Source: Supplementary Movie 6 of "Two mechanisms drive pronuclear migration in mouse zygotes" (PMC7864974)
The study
The authors inject mRNAs for fluorescent markers into mouse eggs, fertilize them in vitro and film the living zygotes, to find out how the male and female pronuclei, which form near the surface of the fertilized egg, come together, and what the actin and microtubule cytoskeletons do in this.

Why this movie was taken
It is part of the description of where actin-nucleating proteins are in the zygote. The zygote has no drug treatment. It expresses mClover3-Spire2 (green), a tagged actin nucleation factor, and H2B-mCherry (magenta), which marks DNA, here that of the male pronucleus. Single panel, a close-up of one side of the zygote; black at the left is outside the cell. The bulge of the surface around the male DNA is called the fertilization cone. Probably a projection of confocal sections 1.5 µm apart. One frame every 3 min, from -12 to 36 min; 0 min is pronuclear formation. Scale bar 10 µm.

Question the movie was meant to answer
Where is Spire2 relative to the male pronucleus and the cell surface, and does its distribution change over time?

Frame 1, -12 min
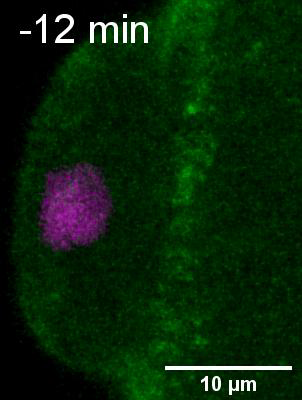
The fertilized mouse egg is turning compact sperm DNA into a male pronucleus, which must then leave the surface and travel inward to meet its female partner. In fertilized eggs generally, sperm chromatin swaps protamines for histones, decondenses and acquires a nuclear envelope, while the overlying cortex bulges into an actin-rich fertilization cone. Spire2 nucleates actin filaments; in mouse oocytes it works with formin-2 to build a cytoplasmic actin network whose nodes are often Rab11a-positive vesicles (PMC3128265, PMC5187413). Its position could therefore show where filaments are seeded, though the tag reports the nucleator and not actin itself.

Twelve minutes before pronuclear formation, the male DNA has already taken up H2B and forms an irregular, ragged-edged mass about 6–7 µm across, only about 2 µm beneath the cone surface. Spire2 does not ring this DNA. It is faint along the cone cortex and sparse inside the cone, but concentrates in a patchy band across the cone's base, about 6 µm inward of the DNA, and at the shoulders where the cone joins the rest of the egg. The patches may be Spire2-bearing vesicles at the boundary between cone and deeper cytoplasm, or a cortical belt around the cone's neck seen edge-on: mouse eggs are known to build an actin cap enclosed by a myosin II ring over meiotic chromosomes, and a similar cortical structure over sperm chromatin (PMC2746308). What remains to be seen is whether this band stays put or moves toward the forming pronucleus.

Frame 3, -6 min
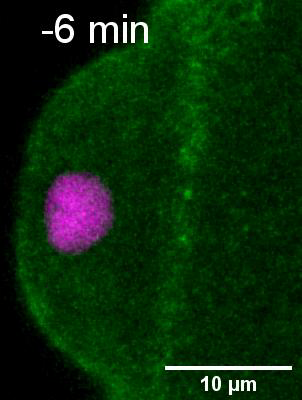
The male chromatin is being drawn into a smooth, compact body while it keeps loading H2B, and Spire2 holds its band at the cone base and builds up along the cone cortex. By -9 min the ragged DNA edges have rounded into an oval, and by -6 min the outline is slightly smaller, about 5.5 by 6.5 µm. Its total H2B signal has grown by about half, so continued histone loading explains much of the brightening; the modest shrinkage would also fit the brief recondensation that mouse sperm chromatin is thought to undergo before the pronucleus swells. The DNA has not started inward and still lies about 2 µm beneath the cone surface.

Spire2's band stays about 5–6 µm inward of the DNA. It looks narrower and straighter, but the amount of Spire2 in it is essentially unchanged, so the nucleator is not dispersing from the cone base. The cone cortex has meanwhile become a more continuous and brighter rim, especially on one flank, so Spire2 is probably being added there. The straighter band could be a belt around the neck turning edge-on, or vesicles drawn into line. No Spire2 has gathered around the DNA, so the band shows no advance toward it.

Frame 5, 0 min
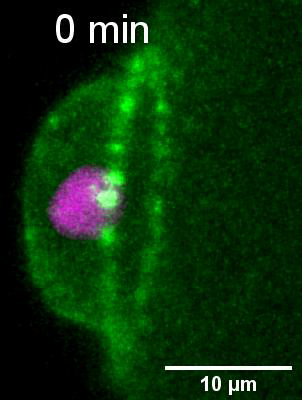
The fertilization cone has begun to collapse, and Spire2 is accumulating around its neck. Between -6 and -3 min the cone's base narrows from over 25 to about 21 µm and its depth from dome to neck drops from about 13 to 10 µm, reaching 9 µm by 0 min. The DNA keeps its 2 µm distance from the dome, yet its centre goes from 8 to under 4 µm from the neck: so far it is carried inward with the cone, not away from the surface. Some egg rotation could contribute to so abrupt a change.

At the same time the single Spire2 band resolves into two strands about 4 µm apart that converge at the shoulders, as a ring around the neck would look when seen obliquely. This favours a cortical belt over vesicles at an internal boundary. The ring also gains Spire2: the signal around the neck nearly doubles by -3 min and is about 2.5 times the -6 min level by 0 min. This is more than the narrowing could produce by crowding, so Spire2 is probably recruited, unless more of the ring has turned into the imaged volume. The outer strand, which touches the DNA at -3 min, brightens most and breaks into beads, and a cluster about 2 µm across overlaps the DNA; a projection cannot tell contact from lying above or below it. The beads could be Spire2-bearing vesicles that seed actin at the neck, but no filaments are marked.

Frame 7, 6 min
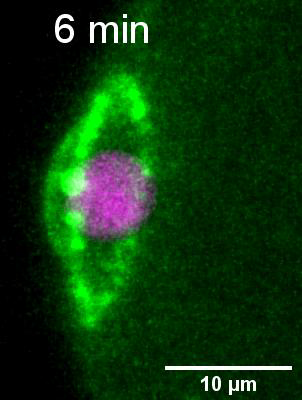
The fertilization cone is flattening and carrying the male pronucleus through its neck. Over 6 min the dome and the DNA both shift about 2 µm inward while the Spire2 ring at the neck shifts about as far outward, so the pronucleus advances about 4 µm relative to the ring, from almost 4 µm short of its middle to level with it. The cone's depth falls from 9 to 6 µm, and the pronucleus still lies about 2 µm beneath the dome. This fits the collapsing cone, or flow within it, pushing the pronucleus inward, although drift of the whole egg could account for part of the opposite shifts. The H2B-marked body also grows from about 6 to 7 µm and rounds up, as expected of a swelling pronucleus.

Spire2 keeps accumulating to 3 min, and its beads merge into a nearly closed loop whose long axis shortens from about 22 to 20 µm. This strengthens the ring interpretation and hints at constriction, although the loop also opens wider across its short axis, so some tilting is likely. The bright cluster stays on the ring's outer strand: it overlies the DNA at 3 min and lies at its outward side by 6 min because the pronucleus has passed it, so it belongs to the ring rather than to the pronucleus. Spire2 may be seeding actin there, but neither filaments nor force are visible.

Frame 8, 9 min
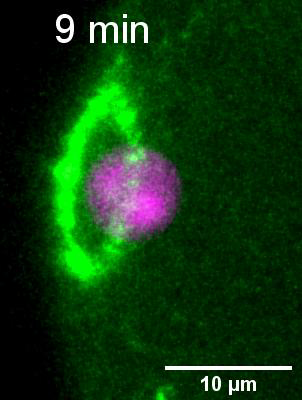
The zygote's Spire2 ring contracts while the male pronucleus advances inward through it. The ring's long axis shortens from about 20 to 16 µm in 3 min without its short axis widening, so tilting alone no longer explains the change. Constriction is now the better reading, unless part of the ring has left the imaged volume. Meanwhile the pronucleus moves inward by nearly 2 µm and swells slightly, to about 7.5 µm. The ring's inner arc now crosses its middle instead of its inward side.

The cone's faint outer rim and the ring's outer arc have become one thick, bright band, probably because the dome has flattened to the level of its neck; added Spire2 may contribute. A Spire2-poor gap now separates this band from the pronucleus, which has begun moving away from the surface rather than only with it. Actomyosin closing the cone could push it inward, but neither force nor filaments are visible. A round, H2B-rich body also appears inside. It may be a forming nucleolus precursor body rather than dense chromatin: mouse pronuclei form several such bodies early, they contain nucleoplasmin 2 (PMC6101414), and nucleoplasmin binds H2A–H2B (PMC4997359).

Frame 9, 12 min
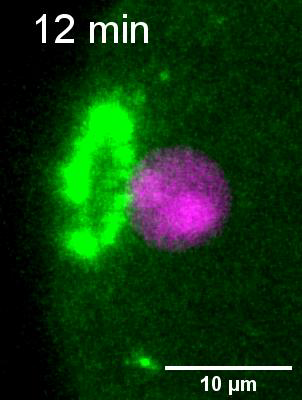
The male pronucleus has cleared the Spire2 ring and is entering the cytoplasm, its fastest step so far. It travels about 3.5 µm inward in 3 min while the ring's inner arc shifts less than 1 µm the other way, so that arc, which crossed its middle at 9 min, now only touches its outward edge. The distance from that edge to the surface doubles to about 5 µm, so the pronucleus is now leaving the cortex behind.

The ring keeps contracting: its long axis shortens from about 16 to 13 µm and its short axis from about 5 to 3.5 µm. Tilting would not shrink both, so constriction gains support. Spire2 thickens into bright clumps, with a gap in the outer arc; constriction probably crowds existing Spire2 together, though recruitment could add more. The ring remains wider than the 8 µm pronucleus, which stays round, so direct squeezing looks unlikely. Cytoplasm displaced by the closing cone could push it, actin growing from the Spire2-rich cortex could add to that push, or microtubule-based transport may be starting; none of these is visible. Spire2 stays at the cortex and does not follow the pronucleus.

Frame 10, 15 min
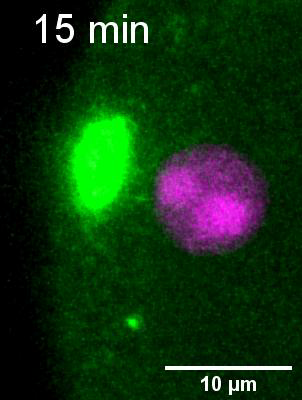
The Spire2 ring has closed behind the male pronucleus. In 3 min, its long axis falls from about 13 to 8 µm and the opening disappears, leaving one dense cortical patch. This is the fastest shortening so far, and the loss of the opening strengthens the case for constriction. The end with the gap retracts at least twice as far as the other, so closure is uneven. If the isolated Spire2 spot near the cortex is the same one as before, it has moved about 3 µm in the same direction as that retracting end and stays about 8 µm from it, as if the cortex beyond the ring were being drawn in with it.

The pronucleus moves another 2.5 µm inward, leaving a Spire2-poor gap of about 2 µm. It slows slightly as closure quickens, so the ring is not pinching it forward; displaced cytoplasm, actin growing from the Spire2-rich cortex or microtubule transport remain possible. It also swells to nearly 9 µm, and a second round H2B body, less distinct before, now stands clear of the first. Two rounded bodies inside a swelling pronucleus fit nucleolus precursor bodies that hold H2B, although dense chromatin is not excluded.

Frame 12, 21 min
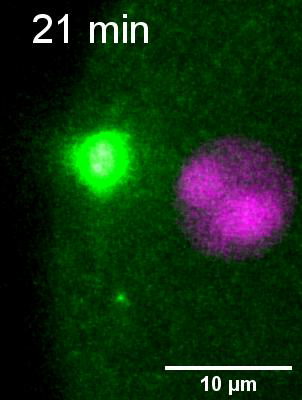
The Spire2 patch keeps condensing at the cortex, while the male pronucleus drops into a slower inward movement. The patch's long axis shortens from about 8 to 6 and then just over 5 µm, so contraction is slowing as the patch becomes nearly round. Its centre probably grows denser: the signal it now gives in the H2B channel is more likely bleed-through from intense Spire2 than DNA. The spot near the cortex comes about 2 µm closer to the patch's centre while dimming, but stays about 8 µm from its edge, so it is moving in step with the shrinking patch. The surrounding cortex may still be drawn in by that contraction, without a separate flow.

The pronucleus advances only about 1 µm per 3 min, against 2.5–3.5 µm just before, widening the Spire2-poor gap to about 3.5 µm. This slowdown fits a push from the collapsing cone that is now spent, with a slower process, probably microtubule-based transport, taking over; drifting on residual cytoplasmic flow is also possible. The pronucleus still swells, to just over 9 µm, and its two H2B bodies keep their relative positions, so it is not rolling noticeably.

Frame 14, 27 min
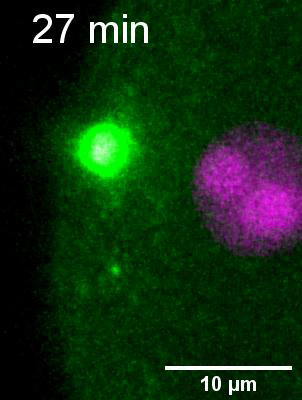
The male pronucleus keeps travelling inward, with no sign that the slower phase is running down. Judged by its two H2B bodies relative to the Spire2 patch, it moves roughly 0.5 µm in the first 3 min and 1 µm in the next. This makes drifting on residual flow less likely and favours sustained transport, probably along microtubules, although two steps are few and no filaments are marked. The pronucleus also swells from over 9 to about 10 µm, yet its gap from the patch still widens to nearly 5 µm. The H2B bodies dim slightly, perhaps as H2B leaves them for the nucleoplasm or they shift out of focus.

The Spire2 patch has nearly finished condensing, its long axis shortening only from just over to just under 5 µm as it becomes round, and it stays at the cortex. The isolated spot comes another 1.5 µm closer to the patch's centre and for the first time clearly narrows its gap to the edge, to about 7 µm. Patch, spot and pronucleus also share a sideways shift of nearly 1 µm, probably whole-egg movement, so only the spot's closing distance supports cortical flow.

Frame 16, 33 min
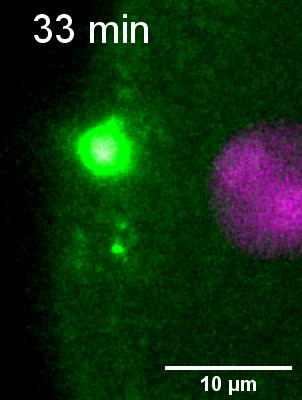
The zygote's cortex is still drawing Spire2 toward the closed ring after the patch itself has stopped condensing. The isolated spot comes nearly 2 µm closer and brightens by 33 min, with a fainter punctum now ahead of it. On the opposite side, small puncta trail from the patch at 30 min; by 33 min its edge is drawn into a short peak there, as if one had merged. With the patch holding its place, convergence from both sides strengthens the case for cortical flow, although vesicle transport could look similar. The patch's main body stays just under 5 µm wide, so these additions are small.

The male pronucleus keeps moving inward at about 0.5–1 µm per 3 min, widening the gap from nearly 5 to just over 6 µm. This fits sustained, probably microtubule-based transport, with no Spire2 gathering around it. Its visible height barely grows, so swelling may be slowing. Its H2B bodies keep fading toward the level of the surrounding nucleoplasm, as if H2B were redistributing, though defocus could contribute.

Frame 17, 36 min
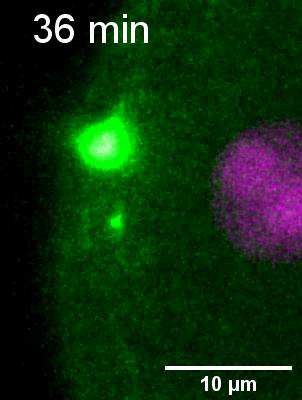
The zygote's cortex keeps gathering Spire2 onto the remnant of the closed ring. The isolated spot closes from about 8 to 6 µm of the patch's centre, under 4 µm from its edge and its quickest approach since the ring shut, and the fainter punctum ahead of it is no longer separate. The two may have merged; if instead the punctum brightened while the spot faded, the apparent speed is exaggerated. On the opposite side, the patch's peak now continues into a thin Spire2 strand about 1 µm long, pointing away along the cortex. This fits material being drawn in by cortical flow, although vesicle traffic along actin could look similar. The patch stays just under 5 µm wide.

The male pronucleus makes its smallest step so far in the slow phase, its H2B bodies shifting inward by roughly 0.3 µm. Its near edge stays about 6 µm from the patch, and its height grows by about 0.5 µm, to about 11 µm. Swelling therefore continues, weakening my suggestion that it was slowing; one short step is too little to say that transport is ending. Spire2 still does not gather around the pronucleus, so the continuing slow movement probably does not depend on a local Spire2 pool.

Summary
The male pronucleus leaves the egg cortex in a fast and then a slow phase, as the fertilization cone flattens and Spire2 gathers at the cone's neck. From -12 to -6 min the DNA lies about 2 µm beneath the cone surface, with a steady Spire2 band at the cone base. Between -6 and -3 min the cone starts to collapse and the band resolves into a ring, probably seen obliquely. Its depth falls from about 13 to 6 µm by 6 min, while Spire2 around the neck rises about threefold by 3 min; beyond that, saturation hides further gain. From 6 to 15 min the ring's long axis shortens from about 20 to 8 µm and its opening disappears. Meanwhile the pronucleus passes through it and moves inward at up to 3.5 µm per 3 min. After about 18 min the Spire2 patch rounds to just under 5 µm and stays cortical, while the swelling pronucleus advances at roughly 0.3–1 µm per 3 min, reaching about 6 µm from the patch. A push from the collapsing cone, perhaps aided by actin growing at the cortex, followed by microtubule-based transport, fits this sequence, but neither force, filaments nor the female pronucleus is visible.

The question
The movie answers clearly that Spire2's distribution changes. Spire2 starts as a faint cone rim and a band inward of the DNA (-12 min), becomes a brightening ring (-3 min on) that the pronucleus passes through (mainly 3–12 min), and condenses into a cortical patch behind it (15 min onward). At 12 min the ring touches only the pronucleus's outward edge; by 27 and 36 min a Spire2-poor gap of about 5–6 µm separates them. Spire2 therefore concentrates at the remodelling cortex and does not travel with the pronucleus. The answer is only partial on contact at 0–6 min, because a projection cannot separate touching from overlying, and on whether Spire2 nucleates actin there. In another zygote of this study that also expresses Spire2, an F-actin marker forms a cortical band behind the pronucleus that shrinks to a small patch as the pronucleus moves away, which makes actin assembly at the Spire2 site plausible.

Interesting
First, the Spire2 ring closes like a contractile ring, shortening by over 1 µm per minute from 6 to 15 min, and between 9 and 12 min both its axes shrink. This could mean that actomyosin purse-strings the cone shut; mouse eggs build an actin cap enclosed by a myosin II ring over meiotic chromosomes and a similar structure over sperm chromatin (PMC2746308). I am fairly sure of the closure but not of its cause, and overexpressed Spire2 might exaggerate it. Myosin-II and actin reporters, ring ablation and myosin inhibition would test this.

Second, Spire2 keeps converging on the closed patch. An isolated spot, if it is the same one throughout, first keeps about 8 µm from the patch's edge as the patch shrinks, then closes to under 4 µm between 24 and 36 min. The patch could mark a lasting sink of cortical flow, or a destination for Rab11a vesicles. My confidence is moderate; faster imaging with surface beads and a Rab11a label would distinguish these.

Third, the pronucleus develops two round H2B-rich bodies (from 9–12 min) that later fade. They may be nucleolus precursor bodies that hold H2B rather than dense chromatin: such bodies form early in mouse pronuclei and fuse (PMC6101414), and in another zygote of this study several round H2B bodies give way to one large sphere by 48 min. My confidence is moderate; a DNA dye with a nucleoplasmin 2 or other precursor-body marker would decide.

